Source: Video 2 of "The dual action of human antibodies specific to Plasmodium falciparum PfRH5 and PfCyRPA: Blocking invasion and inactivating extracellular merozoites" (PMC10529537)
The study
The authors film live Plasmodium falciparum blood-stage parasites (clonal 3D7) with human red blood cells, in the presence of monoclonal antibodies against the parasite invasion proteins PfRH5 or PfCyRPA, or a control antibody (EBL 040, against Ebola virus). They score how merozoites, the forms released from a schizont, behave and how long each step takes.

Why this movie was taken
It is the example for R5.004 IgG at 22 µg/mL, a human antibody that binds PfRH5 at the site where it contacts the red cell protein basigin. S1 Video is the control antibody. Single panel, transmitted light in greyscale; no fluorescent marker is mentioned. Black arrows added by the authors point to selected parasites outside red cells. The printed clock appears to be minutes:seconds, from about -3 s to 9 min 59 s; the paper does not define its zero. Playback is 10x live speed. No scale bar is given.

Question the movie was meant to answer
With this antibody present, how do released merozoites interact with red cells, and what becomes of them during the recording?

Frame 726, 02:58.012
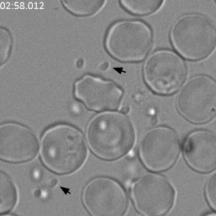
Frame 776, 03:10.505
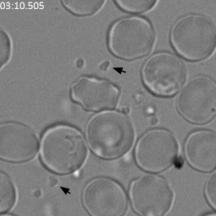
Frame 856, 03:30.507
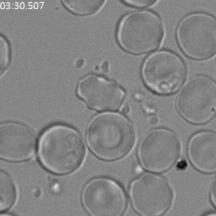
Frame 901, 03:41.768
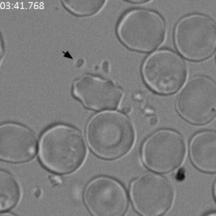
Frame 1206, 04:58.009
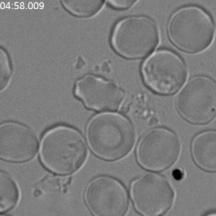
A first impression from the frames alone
Merozoites become lobed, branched, ring-like forms without entering a red cell. Seen: settled merozoites that begin round or oval become bean-shaped, lobed and finally branched between about 2:53 and 5:43. They stay outside every host to 9:59. Established: amoeboid reshaping normally follows invasion, inside the vacuole. Inference: part of the post-invasion (ring) programme may start without entry, perhaps because blocking PfRH5-basigin leaves an upstream activation step intact. My earlier comparison with control movie S1, where settled merozoites stayed compact, argues against time, glass and light alone. Each condition is a single movie, and degeneration on the glass remains a real alternative.

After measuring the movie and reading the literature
Malaria parasites change shape outside blood cells
With an antibody against PfRH5 present, malaria parasites that never entered a red cell still spread into the branched shape normally taken up after entry, which is exactly what the source paper reports and names pseudo-rings.

What could not be tested comes first: this is single-channel transmitted light, so ring identity, membrane integrity, actin dependence and the trigger cannot be read from it. What can be read is shape.

After a schizont bursts, merozoites normally reshape into branched rings only inside a red cell (Fig 1). In this movie, with R5.004 against PfRH5, 3 of 3 settled merozoites that I could follow singly did so outside. Two above the crenated cell are oval until about frame 806, lobed by 1006-1206, and branched by 1386-1496. A third, at lower left, stays compact longer, then extends a T-shape and a thread. Only this one could be measured cleanly: hull area rises from 24-28 to about 78 (x10^-3 red-cell diameters squared) and fill falls from 0.96 to 0.50. At a stricter threshold the rise is smaller, 25 to 45, and a neighbour's thread inflates the late values. The crowded upper boxes add little. Focus and brightness are stable. The observation is real, but the first reader's time window is too tight, and the egress site is too crowded to score.

The comparison movies fit. In control S1 about 11 of 11 settled merozoites are compact at the end by eye, and 3 of 3 measured keep 14-22. In S10 (Cy.007) 1 of 1 measured keeps 23-25. S4 (Cy.009, 60 µg/mL) is mixed. S3 is too faint to count. These are single movies; replication rests on the paper.

The paper settles the status. This movie's own legend says the arrows mark extracellular merozoites differentiating into pseudo-rings about 3 minutes after egress. A mean of 89% reach amoeboid form in this antibody at this dose against 2.8% in control (Fig 4). S3 Fig shows branched forms keeping GFP and a nucleus, against lysis. S4 Fig plots their timing. Figs 2, 3 and S2 concern contact and invasion.

The interpretation is partly supported. A ring-like shape change without entry is supported as morphology in intact cells. The proposed cause, an intact upstream step, is untested; red-cell contact was not required, and the authors favour antibody crosslinking that mimics basigin, also untested. Later work shows the normal change uses factors already in the merozoite, which fits by inference.

Verdict: a correct observation that is a headline finding of the source paper; nothing remains as new.

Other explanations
1. Degeneration or lysis on glass. For: released merozoites lose invasiveness within minutes, and forms flatten and fade. Against: about 11 of 11 S1 merozoites stay compact for the same time, and GFP is retained. About 0.07 as main cause.
2. Default maturation with time whenever invasion fails. For: 2.8-10.7% of control merozoites do some of it. Against: Cy.007 blocks invasion yet does not induce it (paper; 1 measured merozoite). About 0.03 as main cause.
3. First reader's trigger: an upstream activation step left intact because RH5-basigin is blocked. For: RON2L-blocked merozoites also convert, though there the block lies downstream of PfRH5-basigin. Against: red-cell contact not required; R5.004-(22) gives the weakest deformation of red cells (S2 Fig B). Not tested; about 0.2 as trigger.
4. Focus, contrast or schizont debris mimicking branches. For: egress-site cluster contains residue. Against: the other bodies are followed continuously with a stable focus index. Below 0.03 outside the egress site.

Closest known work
PMC10529537 (source, opened): nearest paper; same phenomenon, same movie, with replicates, controls and an integrity test. Nothing is left as new.
PMC6602525 (passages opened): live imaging of R5.011/R5.016; passages read cover invasion timing only; the source says those movies show pseudo-rings on re-examination.
PMC12116788 (passages opened): rapid amoeboid metamorphosis after entry, using factors already in the merozoite including PV6; intracellular, no antibody.
PMC11189555 (passages opened): ring conversion blocked after entry; the opposite phenotype.
PMC12916814 (searched): no match for the pseudo-ring terms.
PMC6594224 (passages opened): passages returned say nothing on extracellular conversion.

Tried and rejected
The first ROI measurement used boxes that clipped merozoites or included red-cell edge; its 'main above', 'S10 top' and clipped rows were discarded, and tighter upsampled ROIs used. S1 d alternates between 22-23 and 53-67 when a second object enters its box, and S10 a reads 106-127 at 165, 195 and 255 s for the same reason; both were excluded as contamination after inspection, not as data. The threshold check weakened the size of the lower-left increase. The egress-site cluster was not quantified. S3 was inspected by eye only because its merozoites are faint and drift in focus. Searches 16-18, 24-26, 32 and 38 found no earlier report by title or abstract of antibody-induced extracellular ring forms.

